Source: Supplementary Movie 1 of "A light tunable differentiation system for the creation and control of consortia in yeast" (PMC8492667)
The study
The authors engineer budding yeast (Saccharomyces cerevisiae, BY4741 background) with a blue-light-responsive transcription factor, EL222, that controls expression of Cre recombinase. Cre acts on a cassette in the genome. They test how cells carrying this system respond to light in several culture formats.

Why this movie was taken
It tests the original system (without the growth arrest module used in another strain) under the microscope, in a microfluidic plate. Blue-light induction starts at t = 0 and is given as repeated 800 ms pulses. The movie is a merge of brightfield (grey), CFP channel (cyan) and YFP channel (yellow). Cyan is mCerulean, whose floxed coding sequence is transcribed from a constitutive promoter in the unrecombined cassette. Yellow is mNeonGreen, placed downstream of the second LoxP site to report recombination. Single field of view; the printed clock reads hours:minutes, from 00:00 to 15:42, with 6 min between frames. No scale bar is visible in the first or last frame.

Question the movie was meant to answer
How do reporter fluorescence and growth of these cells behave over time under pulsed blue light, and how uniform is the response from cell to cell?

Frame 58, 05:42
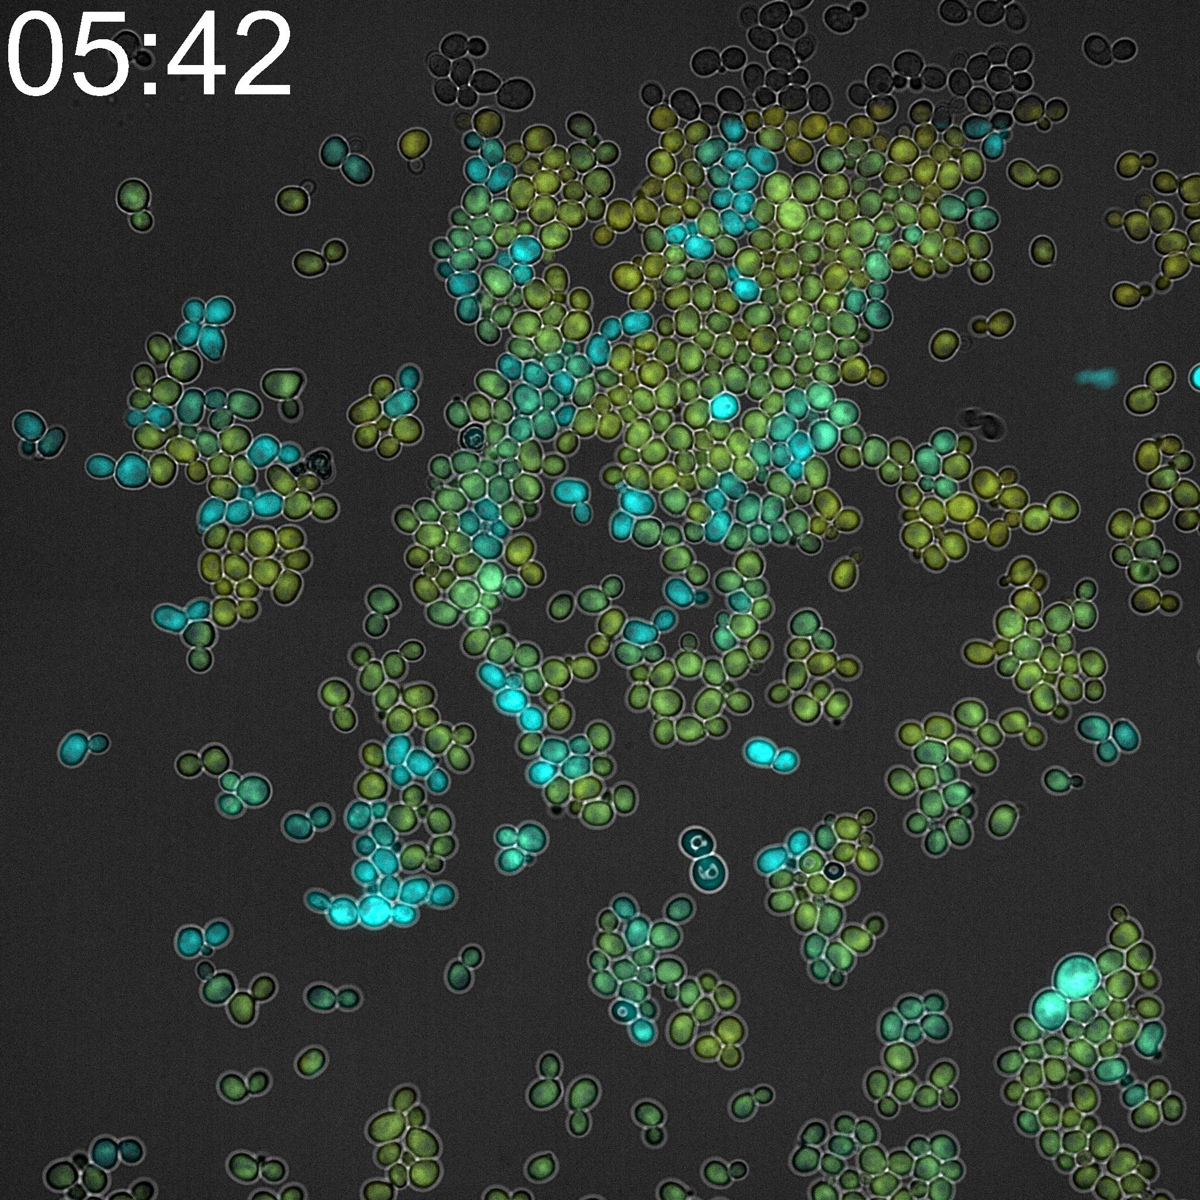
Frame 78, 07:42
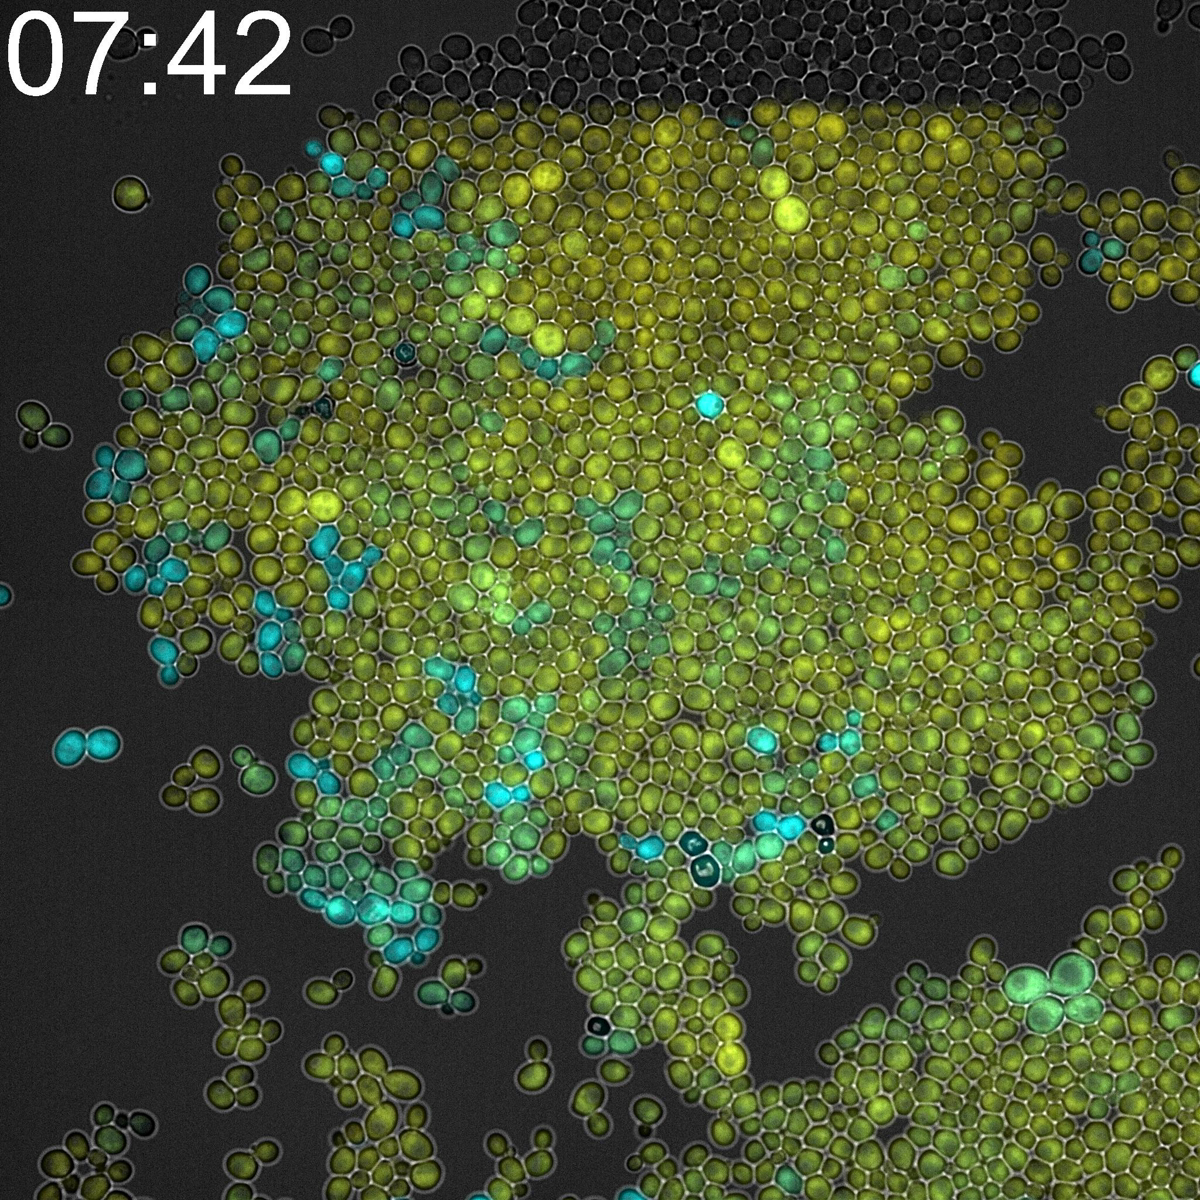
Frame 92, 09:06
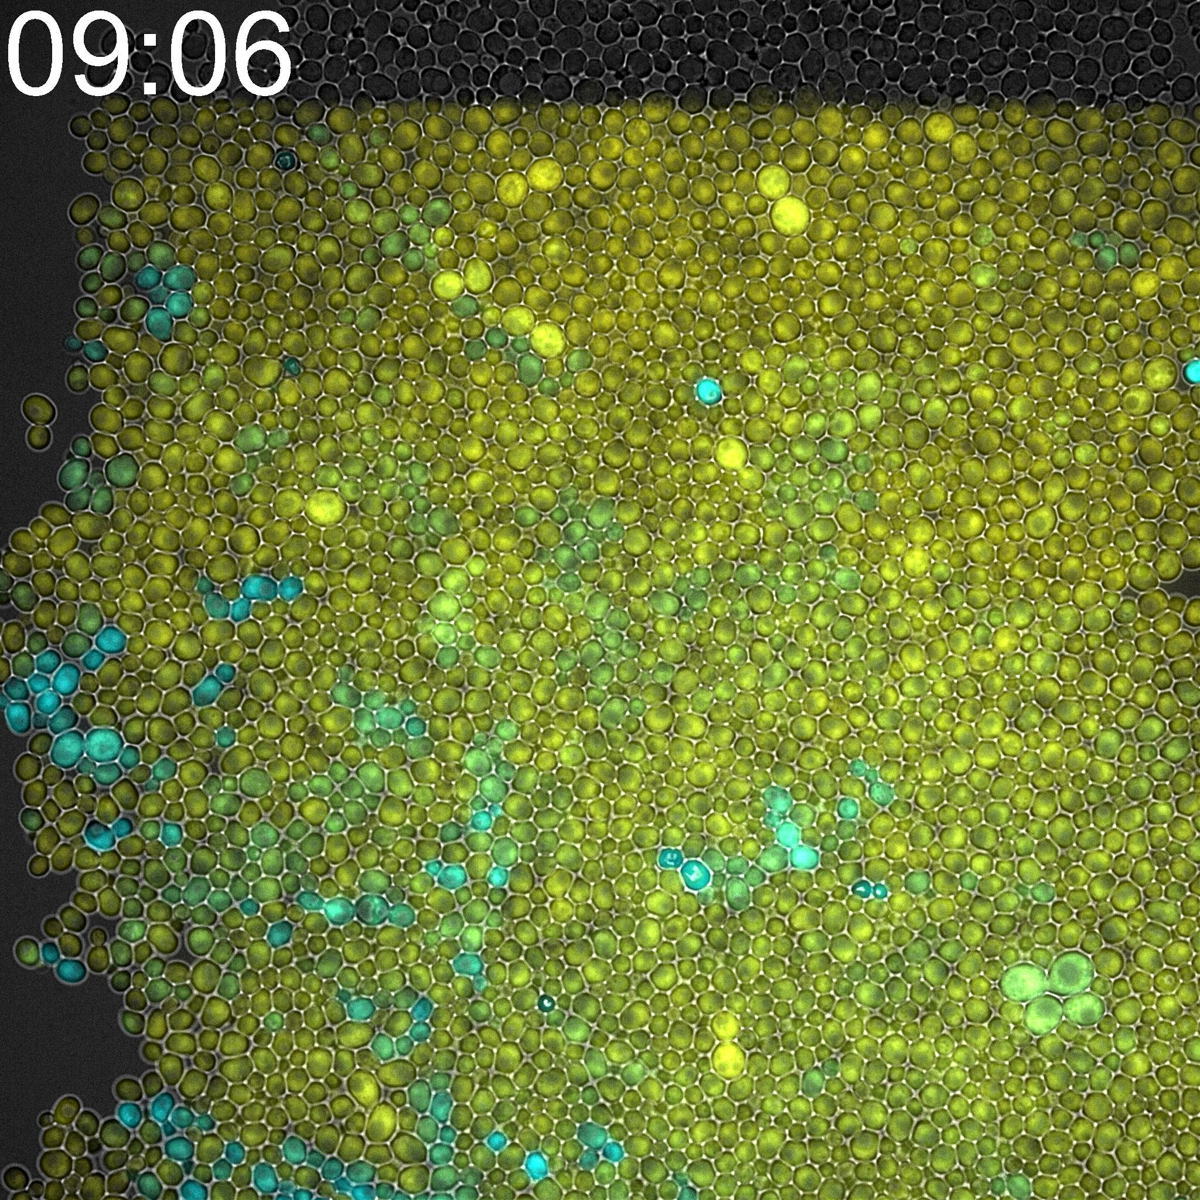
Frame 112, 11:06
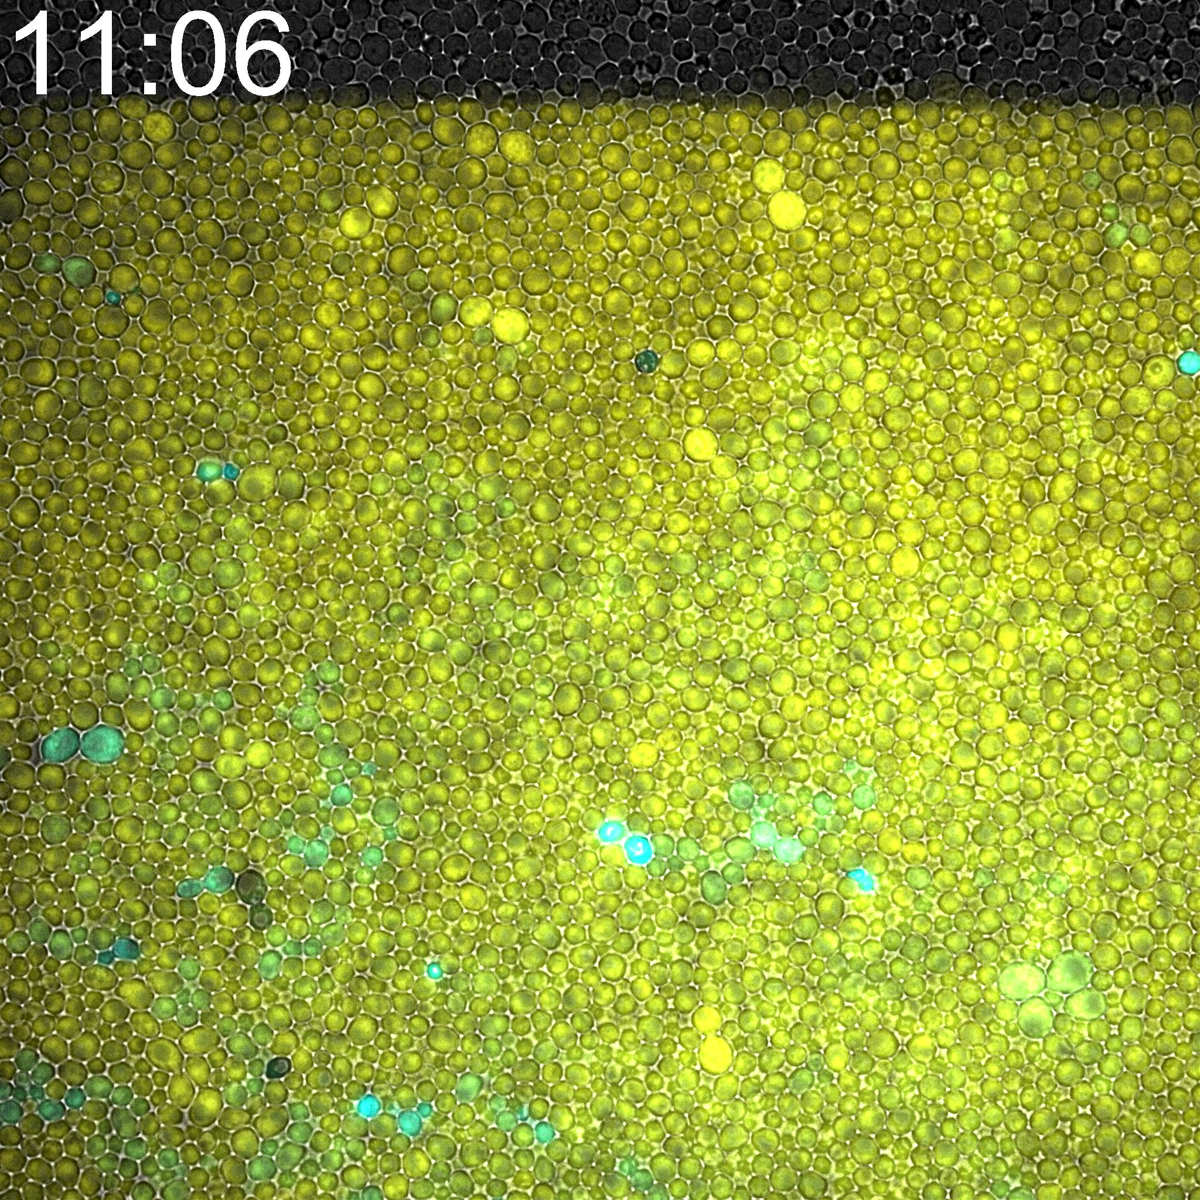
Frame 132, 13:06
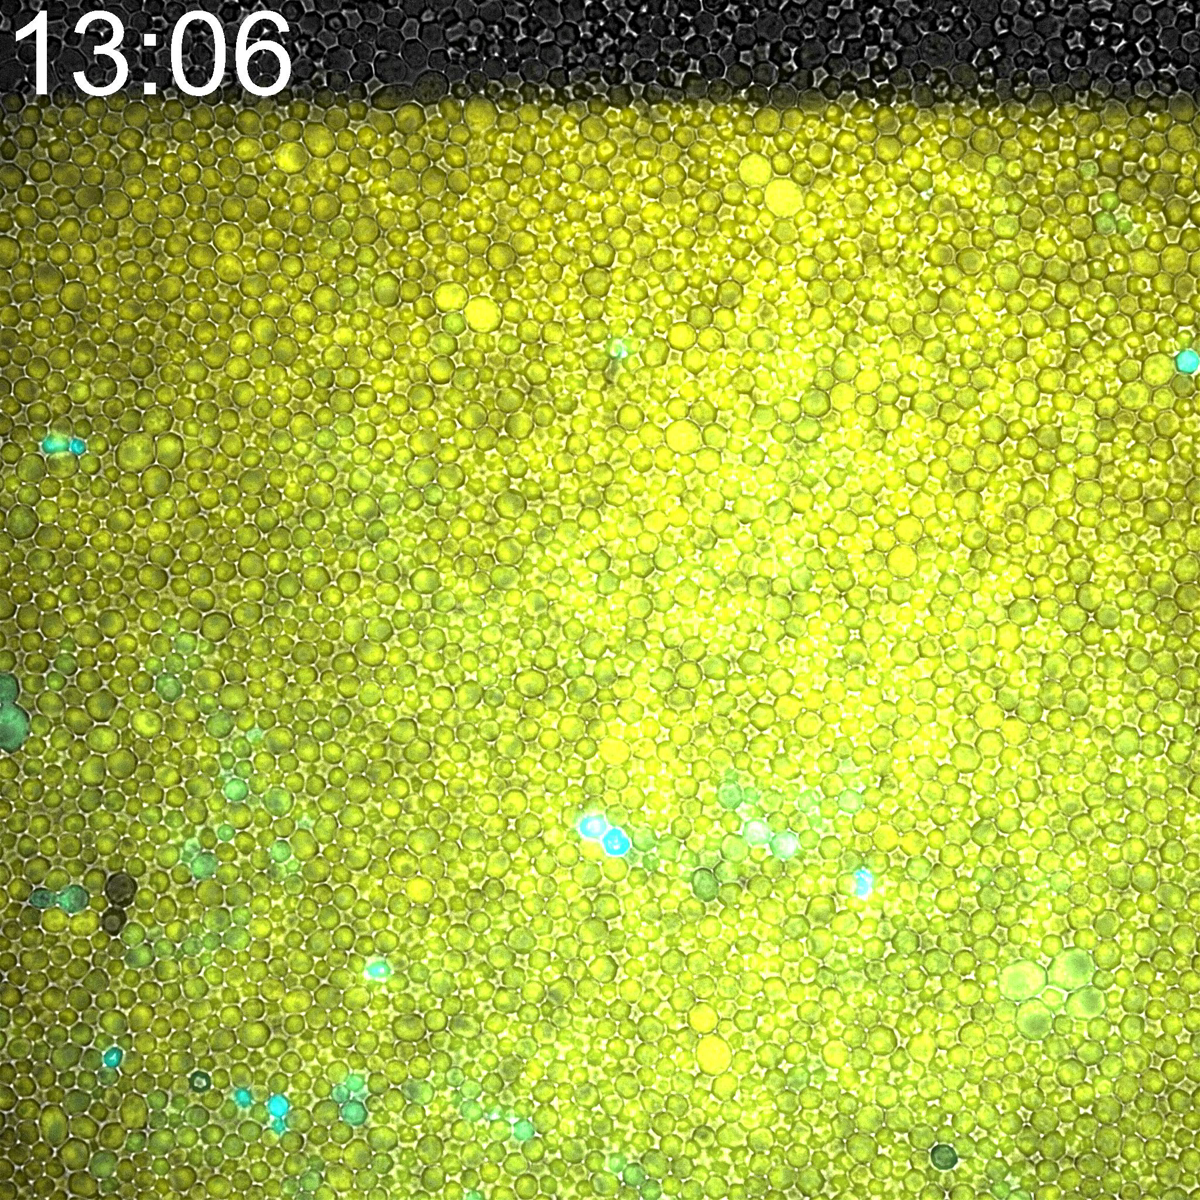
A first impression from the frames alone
Dead cells of different ages begin brightening in the CFP channel at about the time the living sheet surrounds them. Seen: the doublet went dark by about 05:12 to 05:18, the pair by 05:36, and the single cell between about 06:12 and 06:42. All stayed dark or kept fading while bordered by open medium. Gain is visible in the pair from about 07:24 to 08:00 and in the other two by about 08:54 to 09:06, as gaps close. The pair and doublet then become brighter in the CFP channel than almost every living cell. The delay after death therefore differs, whereas the onset roughly matches engulfment. A cell that collapsed at 14:12, already inside the packed sheet, brightened within about an hour. Inference: contact or the crowded local medium may drive the signal, for example by dead cells taking up fluorescent metabolites released by neighbours, or by low oxygen or pH changing autofluorescence, rather than slow ageing of the corpse alone. Spill-over from neighbours cannot be the whole cause, since the corpses outshine them. Against a universal rule, a dark adjacent pair in the crowded sheet did not brighten before leaving view.

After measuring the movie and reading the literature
Some dead yeast turn cyan as colonies close in
In one movie, 8 of 11 measured dead-looking yeast cells, dark after losing their reporter colour, later gained a cyan-channel signal, the five that began in or beside open space doing so at about the time living cells filled the space around them, while three others in the packed sheet did not brighten clearly.

The decisive tests could not be run. No isolated corpse can be followed past about 08:00, there is no viability dye or spectrum, and the timing test on five corpses is not significant. What follows is a confirmed brightening with an unsettled cause.

In Supplementary Movie 1, 8 of 11 measured dead-looking cells first go dark and then gain signal in the cyan channel. Green minus red isolates that channel in the merge. The four reader-listed corpses measured fall to 6-25 grey levels and climb to 126-184, while living cells around the pair and doublet stay at about 22-40. Spill-over and display changes cannot account for this.

The onsets need correcting: 06:54 and 07:36 for the pair, 07:12 for the doublet and 08:06 for the single cell. Two of them begin 6-7 frames before full enclosure, and the doublet had already touched its small colony for about two hours. Contact alone is not enough.

A further corpse, three-lobed and abnormal at time zero, loses its CFP over five hours, stays dark for about two more, and rises as the gaps around it close. Thus all five corpses that went dark before closure rose around it. Enclosure predicts onset slightly better than the clock (scatter 3.0 against 4.5 frames), but neither enclosure nor time since darkness correlates significantly, and their 1.2-2.4 h delays after darkness would also fit a roughly fixed ageing delay.

Cells that died inside the sheet are mixed. Three of six brightened within about 0.1-1 h, faster than the early five; one stayed flat until it collapsed at 14:12 and then rose at constant area. Three did not clearly brighten over 1-3 h, and mostly kept their outline. Crowding is therefore not sufficient. A second requirement such as membrane rupture is plausible but untested.

A chamber-wide change at 7-8 h remains a strong rival, since the field fills smoothly over those frames. Movie 2 never becomes crowded and its single ghost stays dark, a weak control.

The paper's text does not mention this. Fig. 1d shows the same field at 10 h with bright objects in the mCerulean panel near the corpses, and Supplementary Fig. 6 shows another field without comment on corpses. The nearest paper opened describes blue death fluorescence in worms and cites a budding yeast report. What may be new is only the delayed gain near sheet closure in some dead yeast. Following isolated, packed and conditioned-medium corpses with a permeability dye would decide it.

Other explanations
1. Chamber-wide change at about 7-8 h, about 25% as sole driver. For: five onsets within 72 min; open area falls smoothly from 0.47 to 0.28 over f70-80, and the authors' example cell-number curve bends from exponential at about 7 h (Supplementary Fig. 6f). Against: the last corpse enclosed rises last. Crowding and clock cannot be separated here.
2. Corpse-autonomous course (ageing, collapse or rupture), about 20%. For: early five rise 1.2-2.4 h after going dark; late cell and BL1 rise at collapse; non-risers mostly keep their outline. Against: late cell, R1 and BL1 are faster (0.1-1 h); the three-lobed corpse looked collapsed from the start; the pair rose without an obvious collapse. Different death types could explain both.
3. Spill-over, display scaling, lensing or shrinkage concentration, under 5%: corpses outshine neighbours; area flat while late-cell CFP rises over threefold.
4. Renewed mCerulean synthesis, about 5%: unlikely in cells that lost all reporter, but not tested.

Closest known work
Nearest opened: PMC3720247 (excerpts), blue 'death fluorescence' in C. elegans from anthranilate esters. Same: blue signal rises with death. Differs: worm intestine, a burst at death. It cites Liang 2007 for blue fluorescence rising with budding yeast death (not available here, not read). Left as possibly new: the delayed CFP gain of single dead yeast near sheet closure, and its absence in some.
PMC7718758 (excerpts): light dose and autofluorescence in yeast; no corpse brightening in the passages read.
PMC4931842 (abstract only): blue autofluorescence marks recent worm death.
PMC6624017 (abstract only): nutrient gradients in yeast monolayers, not corpses.

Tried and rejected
Spill-over, CFP gain drift and shrinkage: too small. Contact as sufficient cause: contradicted by the doublet, R2, R3 and brown cell. Timing correlations: not significant at n=5. Isolated corpse after about 08:00: none that could be followed. Tracks of the upper doublet cell, BL2 and the late companion drifted or were too short, and are not counted; a dark doublet appearing at f95-96 rose from about 16 to 84 but its origin and track are uncertain, so it is not counted. The three-lobed corpse was lost by the tracker after f76 (a check later values invalid); a check values before f81 lock on to living neighbours and were discarded. Movie 2's dim cells that turn cyan are intact, not corpses.

